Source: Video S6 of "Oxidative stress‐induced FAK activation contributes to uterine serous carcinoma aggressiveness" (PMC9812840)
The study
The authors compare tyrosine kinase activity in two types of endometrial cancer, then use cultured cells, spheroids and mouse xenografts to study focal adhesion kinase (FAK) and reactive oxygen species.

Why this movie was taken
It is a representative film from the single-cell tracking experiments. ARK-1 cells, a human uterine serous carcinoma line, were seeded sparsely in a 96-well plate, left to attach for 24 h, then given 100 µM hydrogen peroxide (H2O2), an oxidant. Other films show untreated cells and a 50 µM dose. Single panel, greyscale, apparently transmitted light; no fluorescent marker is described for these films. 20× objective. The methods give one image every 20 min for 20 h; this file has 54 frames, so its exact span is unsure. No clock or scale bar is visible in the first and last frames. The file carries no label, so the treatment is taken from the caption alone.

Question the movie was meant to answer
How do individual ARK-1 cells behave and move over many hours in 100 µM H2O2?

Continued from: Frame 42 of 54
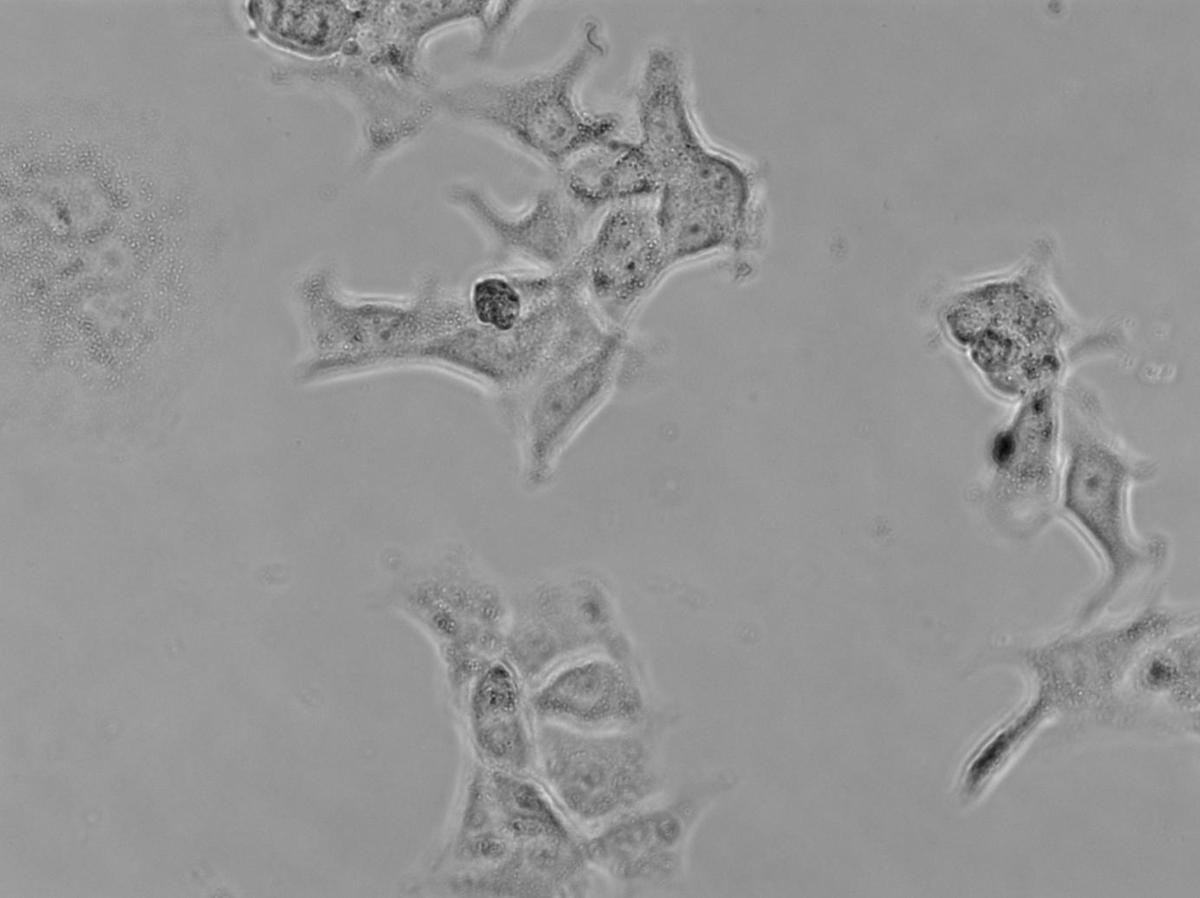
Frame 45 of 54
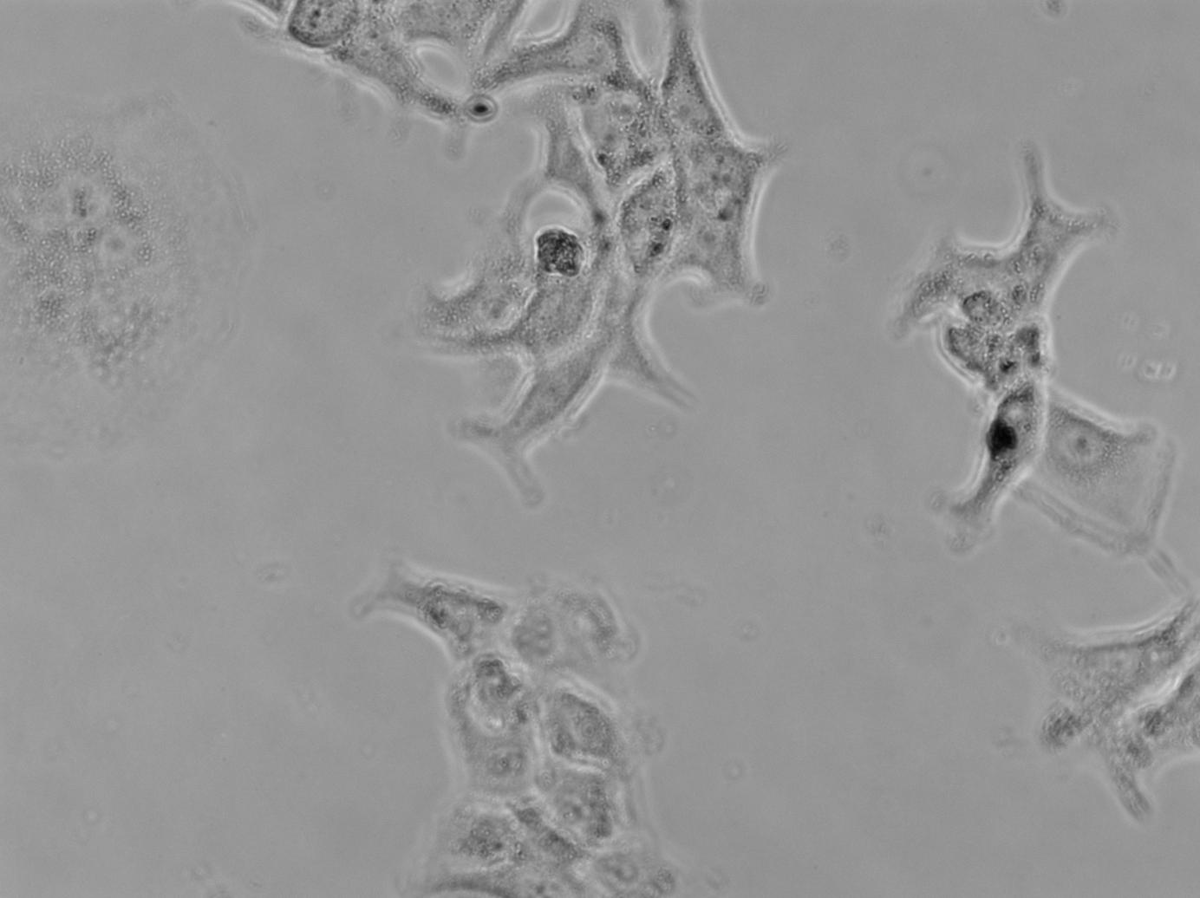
ARK-1 cells are still spreading, contracting and probably dividing late in the film. The newcomer first bows away from the chain behind a curved outer lamella. Within the last image interval it fans into a broad, thin sheet with thickened margins, as Rac-driven actin growth and new adhesions might produce. Its nucleus returns beside the chain, and a thin tether still joins it to the arched cell, whose dense tail has retracted, probably as its rear adhesions released.

The chain's tight mass re-spreads into long prongs, and a nucleus with a nucleolus becomes visible. This strengthens transient contraction over death, though lobed bodies inside could include vacuoles or a corpse.

At the upper edge, two adjacent spheres appear, so the division I left unconfirmed now looks likely. A cell there reaches the central group through a long process.

The trio's dense oval stays compact as the sheet beneath contracts. The island's dense body becomes paler and ringed, fitting engulfment or a recovering cell. The far-left cell stays flat and undivided.

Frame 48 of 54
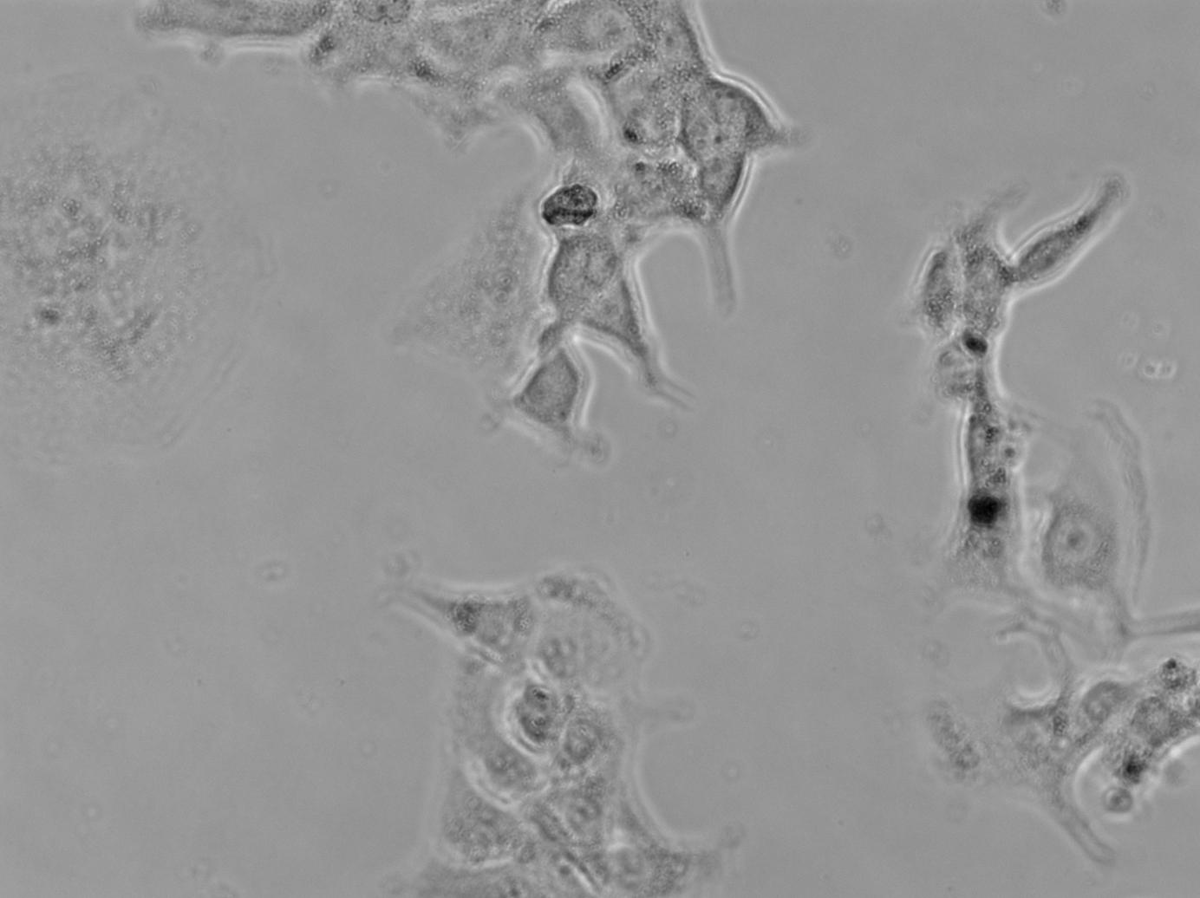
ARK-1 cells are still remodelling their adhesions fast, and two groups are now joining. The newcomer's broad sheet collapses within one image interval into a spindle that shifts toward the cluster, then fans out again behind a thick curved margin, its nucleus clear. Such repeated switching suggests Rac-driven spreading alternating with actomyosin contraction, rather than lasting injury.

The chain's lobed mass stretches and resolves into two narrow cells side by side, with a third tapering away, and a small dark body below them. It therefore held several cells, so an earlier hidden division is again possible. The small dark body may be a fragment or corpse.

The upper-edge cells close against the central group to form one sheet, probably through new cell–cell adhesions, while one central cell flattens very thin. The trio's oval stays compact. The island spreads around a ringed body, which still fits engulfment. In the cluster, new small rounded bodies could be blebs or rounded cells. The far-left cell remains flat and undivided.

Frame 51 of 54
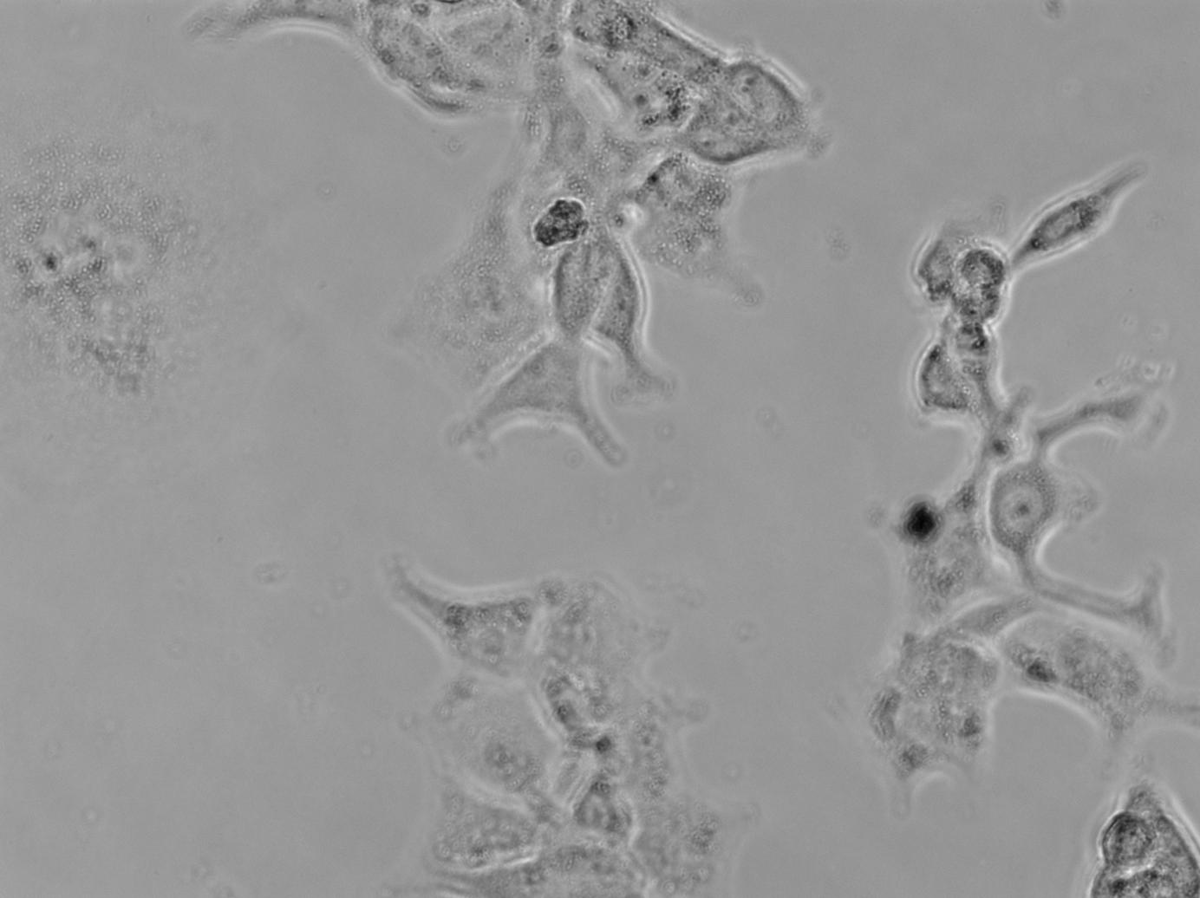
ARK-1 cells are still cycling between spreading and contraction near the end, so the stated dose has not exhausted their motility. The newcomer's fan collapses within one image interval into a branched body tethered to the chain. It then re-spreads toward the chain and contracts again around a clear nucleus, leaving two long arms with splayed tips. Anchored arms around a shrinking body suggest actomyosin pulling against adhesions that persist at the ends.

The chain's narrow cells shorten into compact granular bodies, without clear division. The very dark body shifts to its carrier's outer edge, which favours surface attachment over engulfment.

The cluster's small rounded bodies give way to flat cells that reach the chain, so rounded, re-spreading cells fit better than death blebs. A dense lobed mass enters beyond them, its state unclear. The newly joined upper sheet is already opening a gap, so its contacts were weak. In the island, the ringed body loses its ring and lengthens, weakening engulfment. The trio's oval stays compact; the far-left cell remains undivided.

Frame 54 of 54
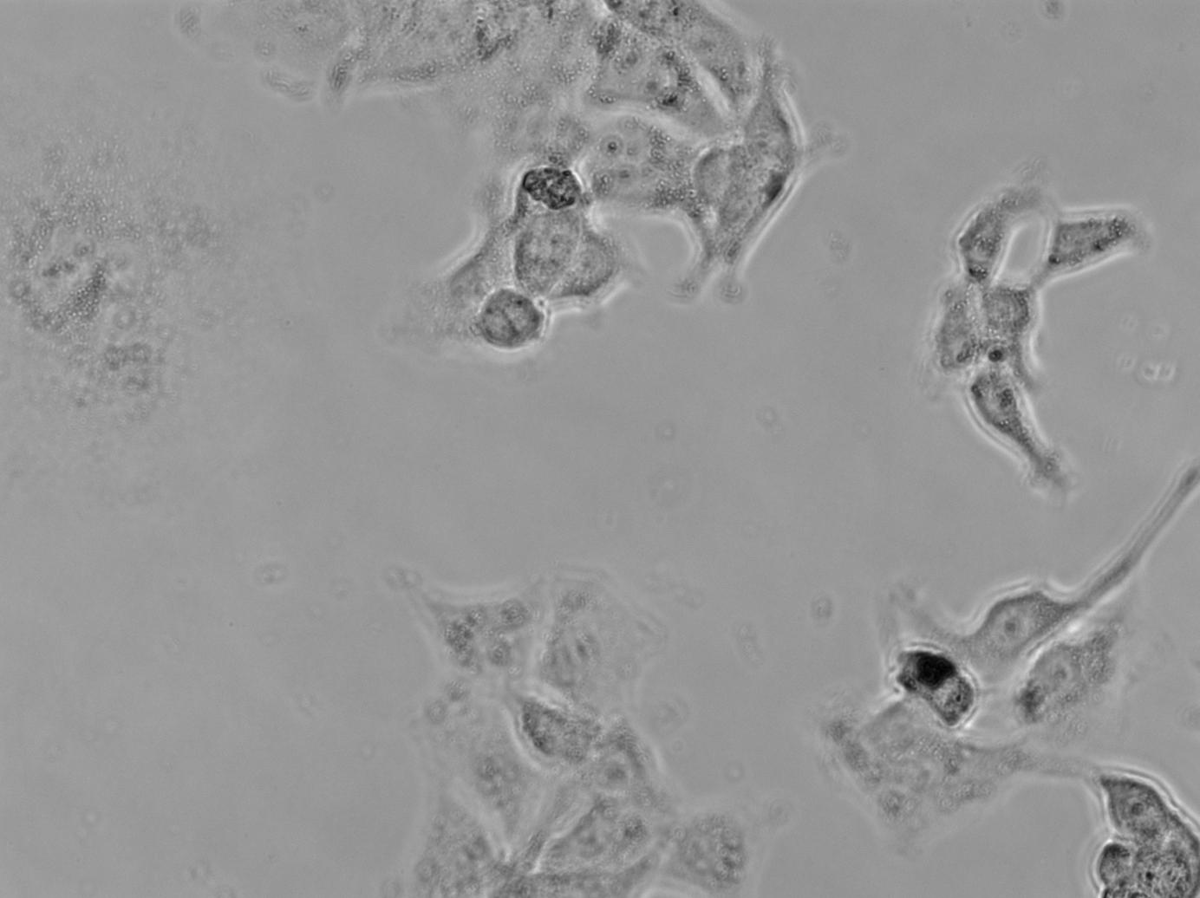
ARK-1 cells are still entering mitosis and crawling as the film ends. The trio group's three-armed cell retracts its arms, becomes a smooth sphere and shows a dividing line in the last image, probably cytokinesis. The very dark body's carrier also rounds, then becomes two lobes within one image interval. Division is likeliest, but the body, still riding on one lobe, hides part of it.

The newcomer refans, then polarises into a spindle. It moves toward the cluster and away from the chain, leaving a long, straight tail, as expected when rear adhesions release late. The chain loses that contact and packs together. The upper sheet re-forms its link to the trio group, so its gap was temporary. The island's formerly ringed body now resembles a spread spindle cell, favouring recovery. The oval stays compact, and the far-left cell undivided.

Overall, the stated dose leaves motility and division working in many cells, perhaps helped by peroxide clearance. Cells in the study's untreated film also round, divide, swing broad lamellae and draw long tails, so these behaviours are not special to peroxide; whether it slows or speeds them cannot be judged from single fields.

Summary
ARK-1 carcinoma cells crawl by extending actin-driven lamellipodia, gripping the substrate through integrin adhesions, and contracting and releasing their rear. For division they dismantle those grips, then rebuild them. Times assume one image per 20 min.

Under the stated dose, cells kept doing both. The central pair divided by frame 8 (about 2 h), the lone cell and a cluster cell by frame 15 (5 h), island cells around frames 18–26 (6–8 h), and a cell that had joined the central group at frame 29 (9 h). The trio and chain divided around frames 32–35 (10–11 h), an upper-edge cell probably around frame 43 (14 h), and the last likely divisions came at frames 53–54 (about 18 h). Most cells split 20–60 min after rounding; the trio's granular cell and the binucleate cell took about 80 min. Most daughters re-spread within one to four images, but the cluster's stayed round for eight or more.

Between divisions, cells alternated broad lamellae with sudden contraction, making, breaking and re-forming contacts. The far-left binucleate cell probably failed cytokinesis around frame 24 and then spread into a thin sheet. Dense bodies persisted, but no death was followed clearly from start to end. Removal of peroxide by cellular enzymes, or by pyruvate if the medium contained it (PMC6925109), may have contributed to this tolerance.

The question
Individual ARK-1 cells survive, divide and migrate for many hours, but unevenly. The cluster's first leaver, very probably also the later newcomer, moved its nucleus along a path of roughly 16 nuclear diameters in frames 17–35 yet ended less than two from its start; in frames 39–54 it covered about 20 and ended six to seven away. It moves vigorously but turns often. The far-left cell spreads more than it travels and the island stays largely in place. Divisions are clear at frames 8, 9, 18, 29–30 and 35. The island knot at frame 22 and the chain's sphere at frame 37 stayed ambiguous.

The movie answers the question partly. It shows behaviour well, but not whether peroxide alters it. Cell margins shifted about 1.7 times as far per image here as in the untreated film of the same series (Video S4), and 1.5 times as far as at 50 µM (Video S5). Yet another untreated ARK-1 film of the study (Video S1) was as lively as this one, if its images are equally spaced. Single fields that differ in crowding therefore cannot separate a dose effect from field-to-field variation, and peroxide decay is unmeasured.

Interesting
1. The far-left binucleate cell rounded, formed a T-shaped and then bar-like chromosome band, furrowed, then flattened as one sheet with about three nuclear regions (frames 19–44). It may have attempted a multipolar division and become more polyploid through furrow regression, perhaps independently of peroxide; in other tetraploid cells, loss of p53 function raises multipolar mitosis (PMC3208627). I am moderately sure; hidden daughters remain possible. Histone and membrane reporters, with DNA content measured across doses, would test this.

2. Cells repeatedly fanned out and collapsed within single intervals, especially the newcomer (frames 45–54). Alternating Rac and RhoA activity, with FAK-dependent adhesion turnover, could drive this. The behaviour is clear, the mechanism a guess. Faster imaging with biosensors, FAK inhibition and catalase would test it.

3. The trio's dense oval and the very dark body are both present at frame 1 and then travelled with living cells. The oval is probably an old corpse that neighbours carry or engulf. The very dark body lay almost still at the field's edge until a cell caught it near frame 25, and then turned edge-on several times (frames 30, 34, 38), so it is more likely flat, rigid debris. Persistence is fairly sure, engulfment uncertain. Annexin V, pH-sensitive dye and confocal sections would distinguish these, and pre-treatment imaging would date them.

